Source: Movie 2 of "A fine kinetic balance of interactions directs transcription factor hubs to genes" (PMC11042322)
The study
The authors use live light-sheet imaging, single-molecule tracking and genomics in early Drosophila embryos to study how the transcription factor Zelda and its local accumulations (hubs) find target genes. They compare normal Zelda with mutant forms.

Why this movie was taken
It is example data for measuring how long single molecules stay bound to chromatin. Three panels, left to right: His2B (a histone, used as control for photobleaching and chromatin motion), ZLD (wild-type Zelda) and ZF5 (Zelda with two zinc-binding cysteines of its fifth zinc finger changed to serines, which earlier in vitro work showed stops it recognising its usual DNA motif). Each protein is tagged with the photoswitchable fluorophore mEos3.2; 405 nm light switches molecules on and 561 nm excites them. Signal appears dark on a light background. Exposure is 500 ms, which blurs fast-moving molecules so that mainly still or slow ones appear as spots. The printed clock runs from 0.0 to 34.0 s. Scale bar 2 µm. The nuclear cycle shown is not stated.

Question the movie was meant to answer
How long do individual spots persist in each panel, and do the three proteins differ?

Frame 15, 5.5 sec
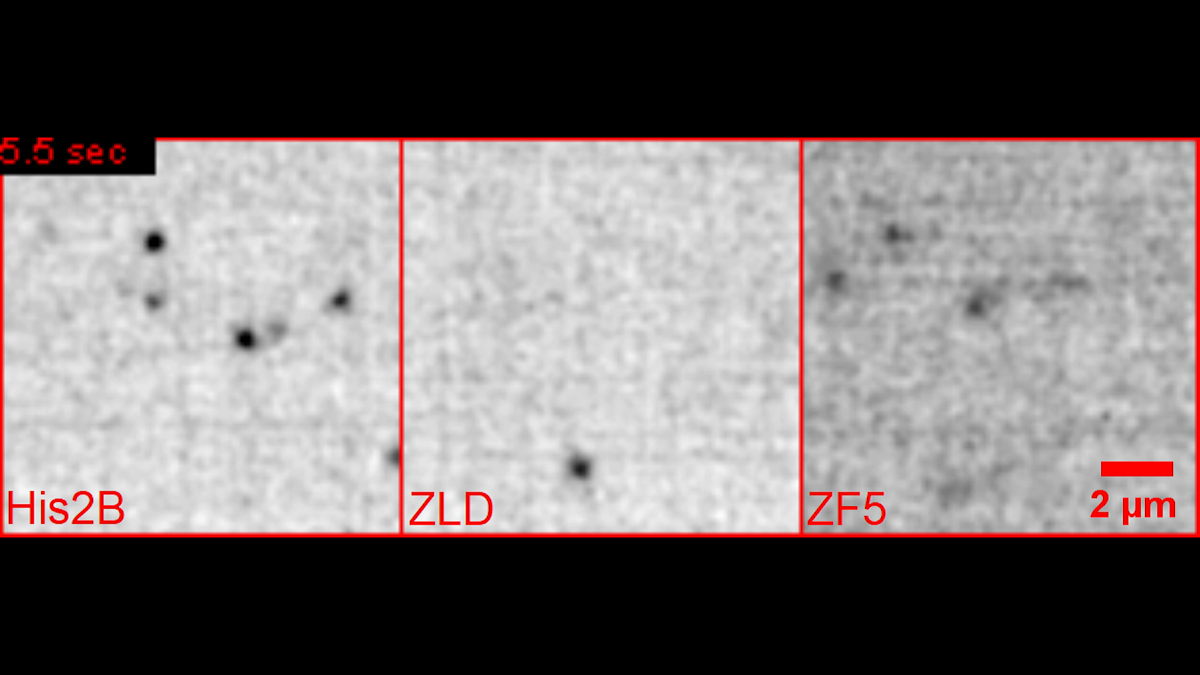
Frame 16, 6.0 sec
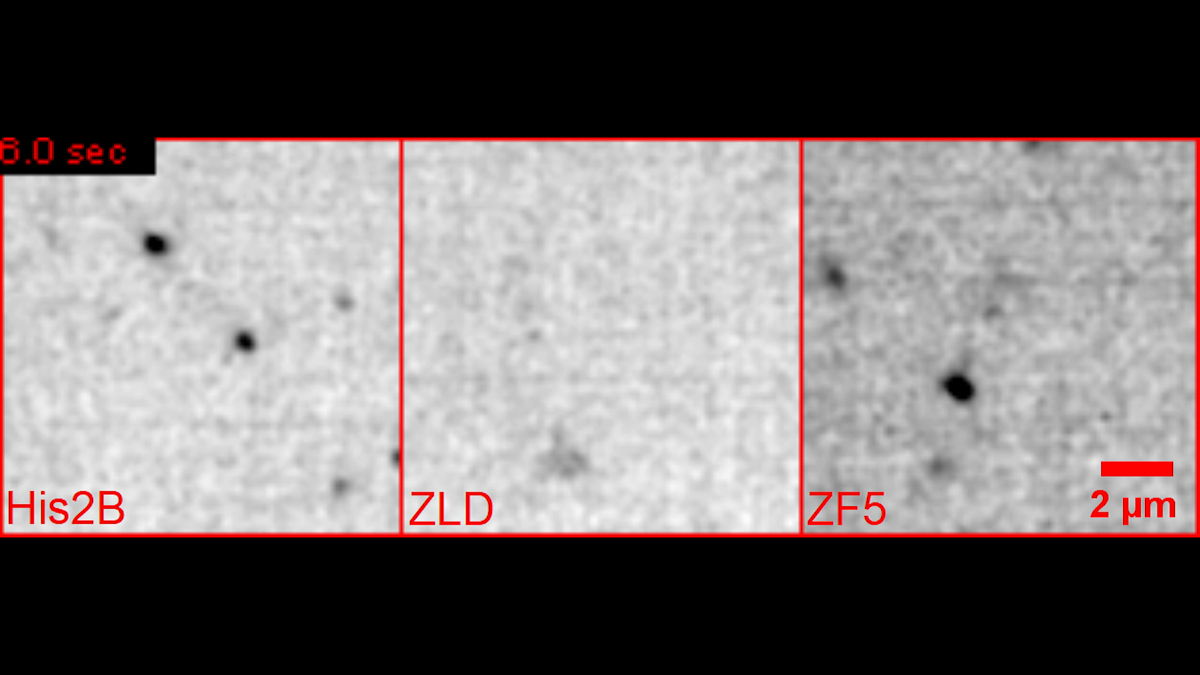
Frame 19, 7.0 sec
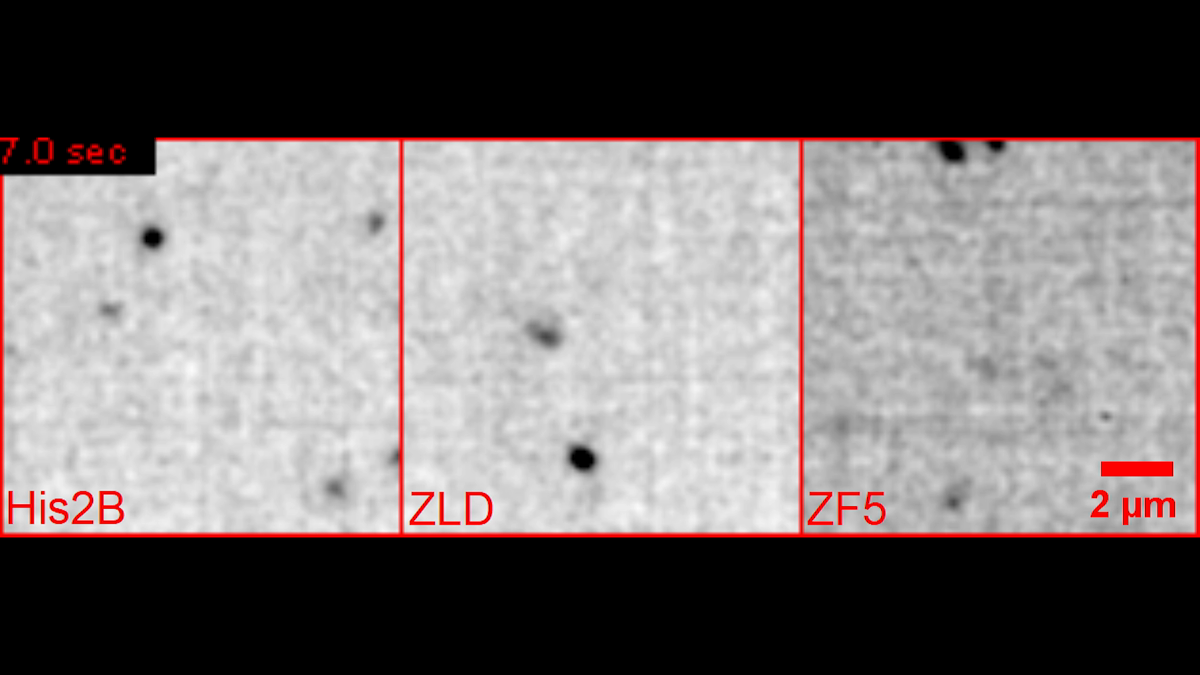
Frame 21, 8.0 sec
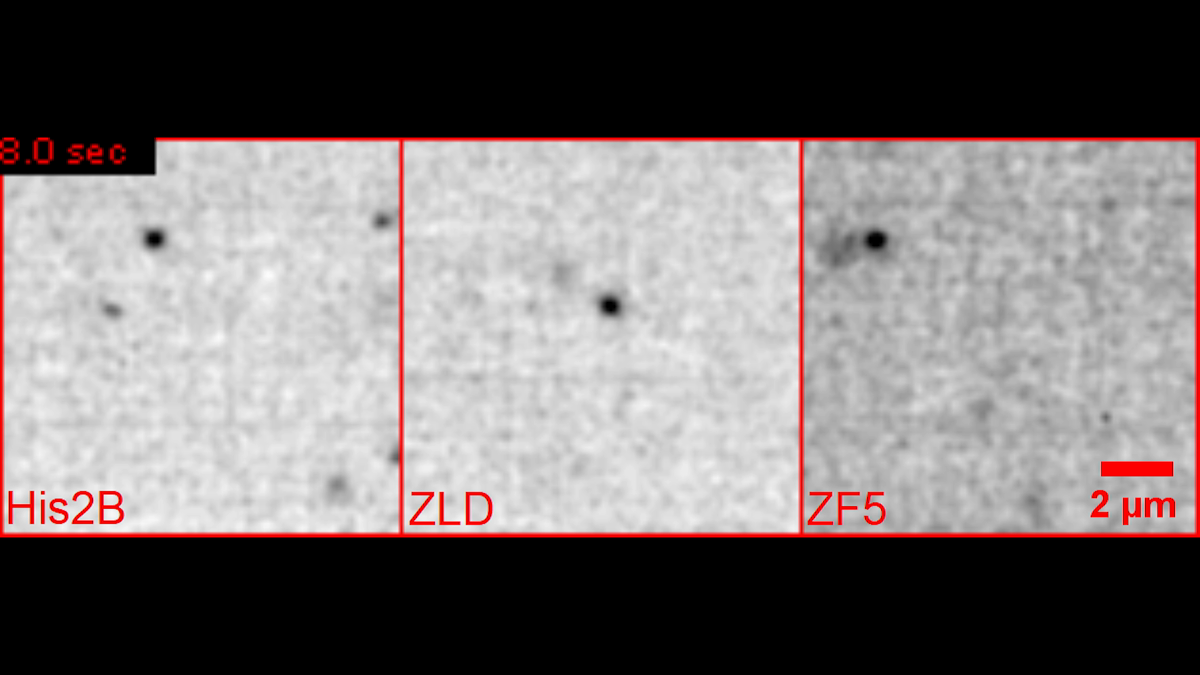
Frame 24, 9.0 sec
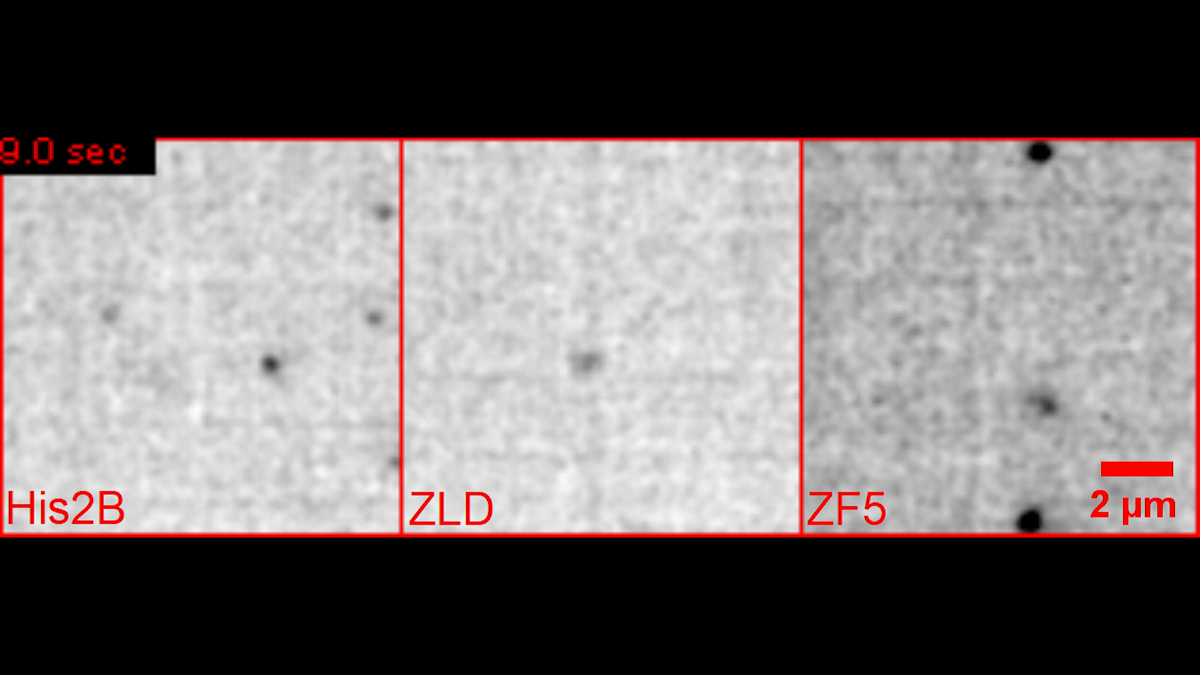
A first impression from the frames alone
Wild-type Zelda is seen at the same small site in two episodes about 23 s apart, each with a compact, then diffuse, then compact sequence. Seen: a compact Zelda molecule at 5.5 s is a diffuse smear at the site at 6.0 s, not visible at 6.5 s, and compact again at 7.0 s. At 28.5 s a compact molecule appears within about 0.3 µm of that place and holds to 30.0 s. The site is diffuse at 30.5 s and, per note 19, compact again at 31.0 s. Inference: blinking alone should leave the site dark, not spread the signal. Local release and recapture, or exchange of molecules inside a long-lived hub or favoured locus, fits better. With so few Zelda spots, a chance overlap is possible. A brief move out of focus could also give a smear.

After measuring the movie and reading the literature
Zelda returns once to one place, cause unclear
In one place (1 of 1 found in the Zelda panel) a glowing Zelda spot reappeared within about 0.1-0.3 µm after 20 seconds of darkness; an already described Zelda hub could explain it, but coincidence or a blinking bound molecule cannot be excluded.

Each compact dark spot here is meant to be a Zelda molecule nearly still on chromatin for half a second. The first reader saw Zelda twice at one place and proposed release and recapture, or exchange inside a hub. The needed tests of cause, a hub channel and a drift marker, are not available in this movie, so cause is inferred throughout.

What is seen: 1 site with 2 episodes. After duplicates are removed, compact spots appear at 5.5 and 7.0 s and again at 28.5-30.0 and 31.0 s, well above background (z 19-31), with about 20 s dark between. Episode means lie 0.04-0.14 µm apart.

The compact-diffuse-compact sequence is only partly right. The 6.0 s smear is real but centred 0.51 µm away, with about half to two thirds of the previous signal. At 30.5 s the site is mainly dim (17.7 units against 65.8 and 103). I first thought that dip was ordinary blinking. The control says otherwise: 0 of 84 His2B triplets dip for a single frame, against 1 of 3 for Zelda. So the reader's doubt about blinking has some support there, from very few cases.

Is the return more than chance? It depends on settings. Within 0.3 µm, p is 0.09-0.46. Within 0.15 µm, p is 0.035-0.12. Tighter linking gives 0.002-0.008 for gaps over 15 s, but counts the same site twice. For one pre-specified pair, chance would be under 2%, yet this pair was picked after looking. The same test finds excess in His2B in most settings and none in ZF5. The 10 ms movies show none, but last 2 s.

The paper already plots Zelda hubs with zero-crossings near 30 and 60-70 s (Fig. 4) and reports clustered Zelda trajectories. A hub lasting through a 20 s gap would therefore be expected, not new. Clustered binding was also reported for Bicoid. I found no long-gap revisit analysis at 500 ms in the passages read.

Conclusion: hub or favoured locus 42%, coincidence 38%, one blinking bound molecule 12%, other 8%. The margin is small and I would not claim a mechanism. The paper's linking allows no dark frames, so a dip like 30.5 s could split one hold into two if it fell below their threshold (untested). The 200 s recordings with a Zelda hub channel would decide it, by comparing revisits inside and outside hubs with His2B.

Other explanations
1. Coincidence of unrelated molecules (about 38%), helped if only the edge of a neighbouring nucleus is in focus. For: p=0.09-0.46 at 0.3 µm; uniform placement gives some pair within 0.3 µm in 23-90% of simulations. Against: within 0.13 µm only 5-37%, and for one pre-specified pair 0.7-1.9% (0.3 µm) or 0.1-0.4% (0.13 µm). Fig. S5A shows a nucleus in that part of the ZLD field, but that it is the same field is inferred.
2. One Zelda molecule that stayed bound and blinked across 20 s (about 12%). For: mEOS3.2 averages 6.48 detections and 3.05 gaps per molecule in vitro; His2B spots go dark and return, e.g. (149,97) lit 5.5-8.5, 10.5-11.5, 13.5-17.0 s, and His2B has 2-3 pairs with gap >15 s against 0.28-0.42 expected, though these may be different histones. Against: residence time about 5 s; median mEOS3.2 off-time only 3 frames in vitro; no one-frame His2B dips (0 of 84).
3. Other (about 8%): fixed camera pixel is unlikely, since known hot pixels are narrower (0.16-0.19 µm) and still; nuclear drift or debris untested.
For the 6.0 s smear alone: motion within the exposure or another molecule is likelier than defocus of one fixed emitter, because the centroid moves 0.51 µm. Faint diffuse spots exist elsewhere: 15 besides this one with peak below 110, but some are successive frames of one spot and only 3 have a peak as faint as the smear, so this is weaker support than a count of 15 suggests.

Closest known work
PMC11042322 (source, opened, nearest): clustered Zelda trajectories and Zelda hubs lasting tens of seconds; it does not, in what I read, follow repeat visits at one site over long dark gaps. Only that single-molecule view would be new, and one event does not establish it.
PMC5666676 (opened by keyword): Bicoid binding events cluster in space and time in Zelda-dependent hubs; other protein, 100 ms, many events.
PMC6307861 (opened by keyword): Zelda residence 5.56 s and dynamic hubs, including 500 ms data; no same-site revisit test in the passages read.
PMC7536177 (opened): mEOS3.2 blinking mimics clusters; in vitro, other exposure and power.
PMC3520911 (opened by keyword): blinking overcounts mEos2 molecules; fixed bacteria.
PMC6281682 (not opened, listing only): Zelda through transient interactions in hubs.

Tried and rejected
My first draft used His2B gaps to argue that 30.5 s could be blinking; the direct test came out against that (0 of 84 one-frame dips in His2B), so I withdrew it and lowered coincidence from 50% to 38%. Draft claim that His2B excess is significant throughout: mostly so, but p=0.06 at 0.3 µm in one of nine settings and up to 0.17 at 0.15 µm. Fixed hot pixel rejected. Duplicate frames removed. ZF5: no excess in any setting (p=0.25-1.0); for gaps >15 s it has fewer pairs than expected (0-1 against 4-5 at threshold 8), unexplained, possibly drift. 10 ms movies: no excess (a first attempt ran out of memory). Molecule counting blocked by clipping. ZLD drift cannot be measured. Matching the ZLD field to Fig. S5A was by eye only.

